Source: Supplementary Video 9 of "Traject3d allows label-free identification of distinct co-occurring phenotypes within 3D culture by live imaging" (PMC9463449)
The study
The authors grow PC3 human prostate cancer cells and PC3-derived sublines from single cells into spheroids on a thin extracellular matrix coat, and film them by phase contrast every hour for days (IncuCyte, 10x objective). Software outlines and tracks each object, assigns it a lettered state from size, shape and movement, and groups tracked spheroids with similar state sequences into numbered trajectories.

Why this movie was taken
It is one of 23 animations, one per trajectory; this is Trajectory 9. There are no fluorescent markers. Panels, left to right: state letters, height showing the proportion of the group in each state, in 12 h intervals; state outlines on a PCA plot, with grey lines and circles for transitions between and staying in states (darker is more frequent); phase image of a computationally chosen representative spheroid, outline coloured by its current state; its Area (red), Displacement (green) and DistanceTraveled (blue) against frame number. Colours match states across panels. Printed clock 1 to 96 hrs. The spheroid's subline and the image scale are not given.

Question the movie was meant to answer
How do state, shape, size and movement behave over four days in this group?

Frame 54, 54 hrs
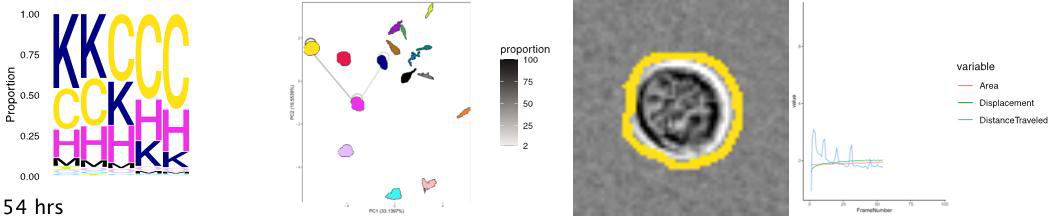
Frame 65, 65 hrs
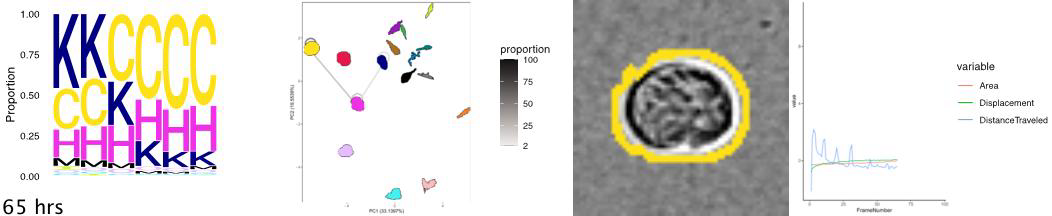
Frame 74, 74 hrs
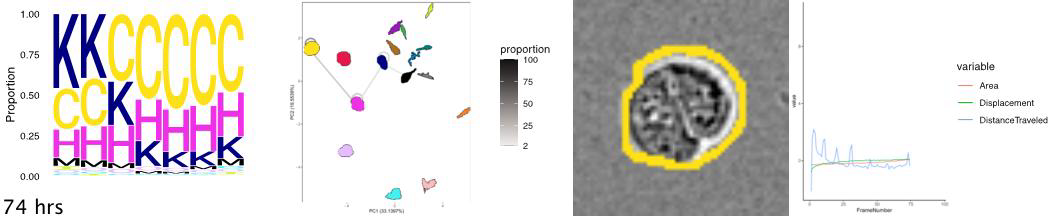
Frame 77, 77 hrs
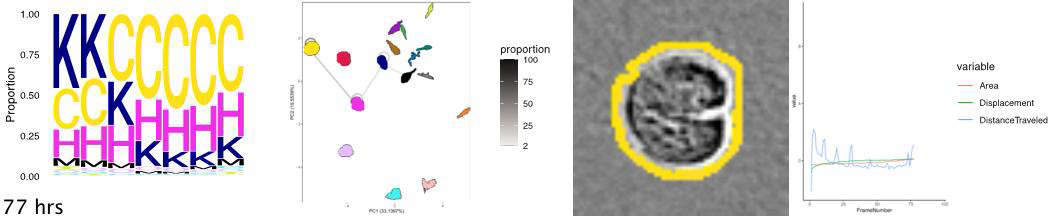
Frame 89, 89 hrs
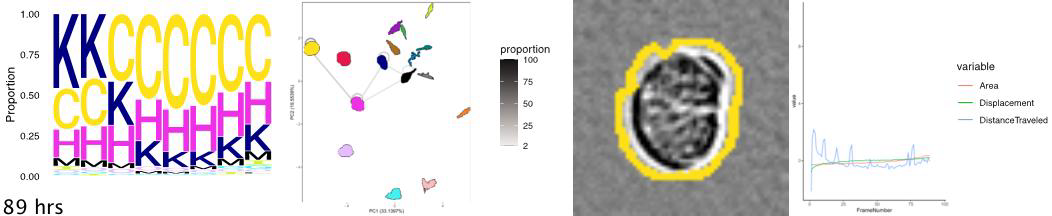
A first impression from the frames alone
Cell-cell seams reopen repeatedly for two days without separation. Frames: bright seams and notches open at 49 to 52, 55, 74 to 79, 84 to 85 and 93 to 95 h. Several close within one to a few hours, yet the cells never part. Known: PC3 lacks alpha-catenin. Inference: contacts may peel or slide under cortical tension while a smaller adhesion holds the cells together. Rotation bringing a fixed seam edge-on could explain some openings, but not the widening of the slot at 77 to 79 h as easily.

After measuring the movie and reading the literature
Clefts in a turning cancer-cell cluster
Bright gaps between cells in one small prostate-cancer cluster come and go, but one late gap simply persists, the cluster is turning during most of the earlier changes, and the late widenings fall at hours when cultures all over the dataset were displaced, so repeated peeling of contacts is not shown.

What is seen. In this one cluster, seams appear at 48-53 h, at 55 h, and from 74 h. The first reader counted five openings. Three of them are one groove that, by eye, stays on the right side in nearly every frame from 75 h on. Seams at 22-33 h came earlier. The cells stay together, but repeated reopening for two days is not shown.

What speaks against contact peeling. The cluster turns. Of 42 hourly steps at 36-78 h, 25 can be scored; 21 go counter-clockwise and 3 clockwise, while unrelated frames show no bias. Late steps are nearly still. With bright ridges clipped the balance is 15 to 2. The groove swept about 70 degrees at 74-78 h, as the texture did. A groove carried round would come into and out of edge-on view.

What speaks against turning as the whole answer. Masking the groove lowers the estimate and one step fails. Some steps are strongly reversed. Only 5 of 7 seam transitions coincide with a changed interior, and similarity that low cannot tell tilting from rearrangement. Turning in one direction is clear in 0 of 5 other movies. In Trajectory 10, which does not turn, the main seam persists but fine seams change.

The groove also widens in 2 steps with little turning, 78-79 and 92-93 h. This is the best evidence for a contact truly gaping. Yet the group movement curves of other trajectories peak at about 74, 77-78 and 93-96 h, when the groove appears and widens. A plate-wide event or refocus may therefore contribute. Its cause is unknown, and it would not explain 48-55 h, where no such peak was found. Fine contrast rises at 92-93 h and is low at the 83 h minimum, so focus is not excluded.

What is untested. Tilt, cortical tension, alpha-catenin and division: there is one plane, one frame an hour, no label, and the subline is not stated.

In print. Supplementary Fig. 11A shows this same cluster with the 48 h arc, 84 h groove and 96 h seam, without comment in the passages found. Coherent spheroid rotation is known in MCF10A cells, and weak contacts without alpha-catenin are known in PC3. The most likely account, at about even odds, is a turning cluster showing existing grooves; rearrangement, a disturbance and modest local gaping remain open.

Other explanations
1. Local opening and resealing of contacts, 0.2. For: groove widens with little turning at 78-79 h (17.5 to 22.2%) and 92-93 h (10.3 to 17.8%; opposite sector falls 8.7 to 6.0%). Against: only 2 steps in 1 cluster; both lie near dataset-wide displacement peaks; masked turn at 78-79 h is -8 to -14 degrees.
2. Cell rearrangement or division making new grooves, 0.15. For: outlined area rises about 12,400 to 16,900 display pixels at 60-80 h; fine seams in the non-turning Trajectory 10 overlap only 0.23-0.40 hour to hour after registration (no static baseline). Against: no mitotic figure resolved.
3. Plate-wide disturbance or refocus, 0.15. For: group DistanceTraveled curves peak at about 74, 77-78 and 93-96 h in Trajectories 9, 8 and 13, with matching peaks in part in 6 and 10, the hours at which the groove appears, widens and widens again. Timing read from small plots, about 1-2 h error. Against: no such peak at 48-55 h, when seams also change; cause of the peaks unknown.
4. Cell-in-cell crescent at 31-50 h: possible by eye, untested.

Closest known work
Nearest opened: PMC10039078 (passages): MCF10A spheroids of about 100 cells in matrix rotate coherently and persistently, with stochastic changes. Same: turning of a round cluster. Differs: other cells, 3D confocal, no clefts in the passages read.
PMC3554680 (passages): PC3 lacks alpha-catenin, adheres weakly through N-cadherin; restoring alpha-catenin tightens contacts. Same cell line; no seam cycles in the passages read.
Abstract only: PMC10656516, fluid-opened microlumens at contacts, modelled with vesicles; PMC10511042, alpha-catenin tension sensitivity in spheroid rounding.
Left as new: at most one PC3-derived cluster that turns, slows near 80 h and keeps a groove of varying width.

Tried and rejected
Bright-ridge fraction in the core did not isolate the 55 h or 74 h seams. Connected notch depth fails when the mouth pinches shut. Rotation in Trajectories 8 (8 CCW, 7 CW; 16 of 66 steps scorable) and 13 (14, 6; 20 of 76) is too weakly matched at hourly steps, so turning as the cause was not reproduced there. Groove-masked rotation gave smaller turns and one failure. My earlier wording that Trajectory 10 simply keeps its seams was too strong: its main seam persists, its fine seams change.

